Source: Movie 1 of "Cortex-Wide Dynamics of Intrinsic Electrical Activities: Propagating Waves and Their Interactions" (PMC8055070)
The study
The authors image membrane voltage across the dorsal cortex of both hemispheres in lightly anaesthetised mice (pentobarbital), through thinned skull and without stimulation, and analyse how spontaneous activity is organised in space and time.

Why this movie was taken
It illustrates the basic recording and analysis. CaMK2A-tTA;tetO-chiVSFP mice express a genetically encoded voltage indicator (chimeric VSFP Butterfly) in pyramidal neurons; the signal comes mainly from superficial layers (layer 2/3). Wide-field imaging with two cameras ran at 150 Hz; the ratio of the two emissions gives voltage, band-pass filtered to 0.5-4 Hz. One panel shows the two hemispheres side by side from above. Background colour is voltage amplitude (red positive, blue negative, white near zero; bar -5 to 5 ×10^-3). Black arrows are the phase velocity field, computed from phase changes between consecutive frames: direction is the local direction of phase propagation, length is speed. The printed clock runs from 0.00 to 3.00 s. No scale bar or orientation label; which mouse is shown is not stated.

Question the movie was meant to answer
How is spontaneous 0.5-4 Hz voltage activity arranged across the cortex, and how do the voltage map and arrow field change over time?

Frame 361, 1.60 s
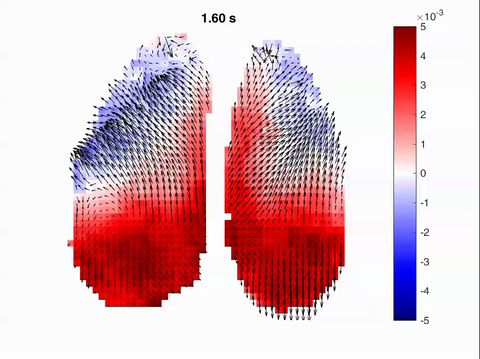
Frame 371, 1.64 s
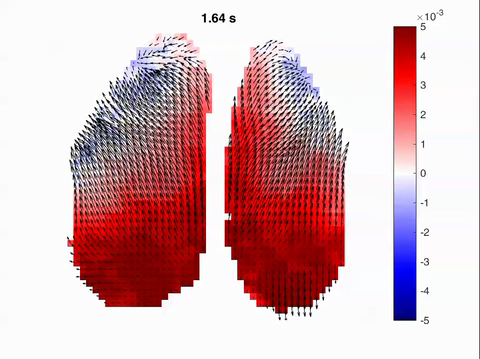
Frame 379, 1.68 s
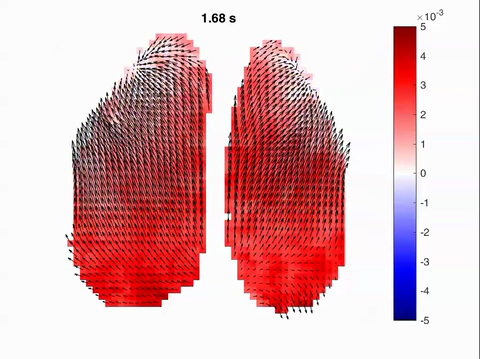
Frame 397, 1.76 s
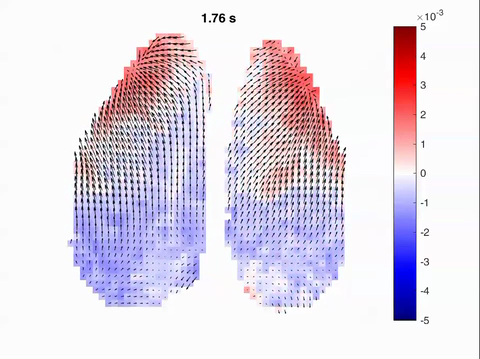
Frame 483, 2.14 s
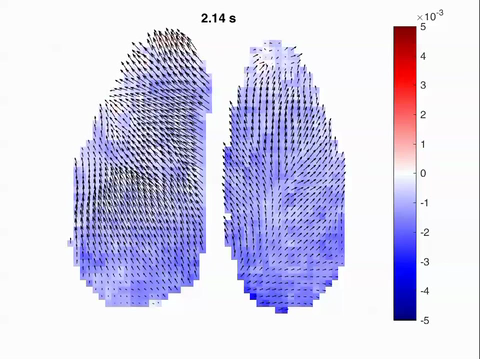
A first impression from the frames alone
Arrow tangles may mark genuine phase slips, not just unreliable near-zero voltage. Seen: orderly arrows cross zero-voltage regions during large waves (about 0.60, 1.12 and 1.76 s), so zero voltage alone does not scramble them. Tangles appear when a territory hovers near zero while neighbours go through a cycle: the second hemisphere's posterior cortex in its nearly failed cycle (1.97 s), and a narrow seam in the first hemisphere where frontal cortex cycles and posterior cortex does not (2.06 s). Established: in an oscillatory field, two regions that complete different numbers of cycles must be separated by a place or moment where oscillation amplitude collapses and phase is undefined. Inference: the tangles may show where and when posterior networks drop out of the cycle. This qualifies the notes' rule that tangles are weak evidence because voltage is near zero; individual arrows there remain unreliable, but the tangle's position and timing may be biological.

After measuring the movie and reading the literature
Arrow tangles mark weak rhythm; skipped beats sometimes
Tangled wave arrows in this brain-voltage movie appear where the rhythm is too weak for its timing to be defined; in the moment singled out, the back of the cortex made a small beat rather than skipping one, although in one other event, about a second earlier, it did skip a beat that the front made.

The arrows in this movie show where the phase of a slow voltage rhythm is moving over mouse cortex. The first reader proposed that arrow tangles at 1.97-2.06 s mark places where the back of the cortex dropped out of a beat. I decoded voltage at 1,316 pixels from the colours and recomputed amplitude and phase. Surrogate tests gave no sign of special coupling, and no raw data or second movie can be examined.

The observation holds. Tangles cover right posterior cortex, then most of that hemisphere, then an oblique seam on the left. Zero voltage is not the cause: with voltage near zero, 1.6% of points are tangled when the rhythm is strong and 35% when it is very weak. Amplitude matters, because phase has no meaning without it.

On the left, relative phase across the seam climbs from 0.1 to 1.06 cycles, so a slip exists in the signal as displayed. On the right the border is ragged and noise-sensitive. Tangles hardly prefer the left seam over the rest of that hemisphere.

The slip does not show a dropped beat. A voltage peak is present in 244 of 245 posterior pixels, close in time to the frontal peak. It stays mostly below zero, so Hilbert phase does not count it. High-pass filtering at 1 Hz or above removes the mismatch in both hemispheres; at 0.75 Hz it goes only on the right. The verdict therefore depends on how the slow offset is treated, and whether that offset is biological is untested.

One other event does fit the idea. At about 0.84 s frontal and middle cortex beat in 625 of 632 pixels and posterior cortex in 13 of 245, and the one-cycle mismatch survives every filter tried. An amplitude null runs along the border and tangles gather beside it. A third candidate, near 1.45 s, is not a consistent full-cycle slip. So this is one event of three.

Even that needs no special mechanism. Of 200 surrogates with the same spectra and cross-spectra, 97% had at least as many slips, and 46% of a second set of 200 had at least as many both-hemisphere mismatches. Tangles gather near slips in surrogates too. The front simply runs faster (spectral centroid 2.5-2.9 Hz against about 2.0).

All nine figures were viewed. None plots phase slips or amplitude nulls. EEG work already treats Hilbert phase slips as cortical transitions, and locally restricted slow waves are established. What remains is a useful caution for reading such arrow maps, and one event worth checking in the full recordings.

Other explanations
1. True posterior dropout at 1.97-2.06 s (first reader). For: clean, noise-stable left slip, surviving 0.75 Hz high-pass on the left. Against: peaks in 244 of 245 posterior pixels; mismatch gone at 1 Hz and above. About 0.15.
2. Tangles are low-amplitude noise with no special link to slips. For: below amplitude 0.15, tangle rate near and far from slips is equal (0.418, 0.415); surrogates show similar enrichment near slips (0.2215 v 0.11 below amplitude 0.3; real 0.131 v 0.053; 8 surrogates). Against: at 0.3-0.5, 0.426 near v 0.200 far, though steep phase gradients near slips would also do this. About 0.6 as the main account.
3. Slips exceed what shared spectra predict. Against: 97% of 200 surrogates had at least as many slips; both-hemisphere mismatches, 2 in the real clip, were matched or exceeded in 46%. Under 0.05 from this clip.
4. Zero voltage alone. Rejected.
5. Decoding or video artefact. For: recomputed arrows match drawn disorder only modestly (rho 0.33). Against: disorder lies at decoded low amplitude by eye; no repeated frames. About 0.05.

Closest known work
Nearest: PMC8055070 (source, opened): same data and phase method, front/back mixtures and disorder; no cycle counts or amplitude nulls.
PMC6292652 (opened, passages): the arrow-field toolbox; weak smoothing can give spurious noise-driven patterns. Same caution; no slips.
PMC11893552 and PMC10293627 (opened, passages): Hilbert phase slips in human EEG read as cortical transitions, checked against shuffled data. Same concept; different species and bands, no imaged seam.
PMC5401891 (opened, passages): same indicator; states that slow waves may be locally restricted while neighbours are in another state, which covers the biology of the 0.84 s event.
PMC10015011 (opened, passages): same indicator, local versus hemisphere-wide waves; singularity means zero velocity.
PMC5434474 (opened, passages): Hilbert amplitude and instantaneous frequency are very sensitive to voltage perturbations in a model neuron.
PMC11053005 (abstract only): phase is indeterminate where wave amplitude is zero.
Left as new: an imaged, filter-robust one-cycle mismatch seam with arrow tangles beside it, in both hemispheres, seen in one event.

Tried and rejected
A coarse 8-pixel disorder score was swamped by arrow length, so a finer one was used. Regional mean phase is ambiguous by whole cycles, so per-pixel counts were used. Upward zero-crossing counts agreed on the left (about 1.8 v 0.5) but share the baseline dependence. Recomputed arrows matched drawn ones only modestly (rho 0.33), so the 8-surrogate tangle test is weak. I first counted the 1.45 s event as a filter-robust repeat; regional counts do not support that (0.41 left, -0.09 right as displayed, varying with filter), so it is downgraded. Clip ends were excluded from slip statistics.

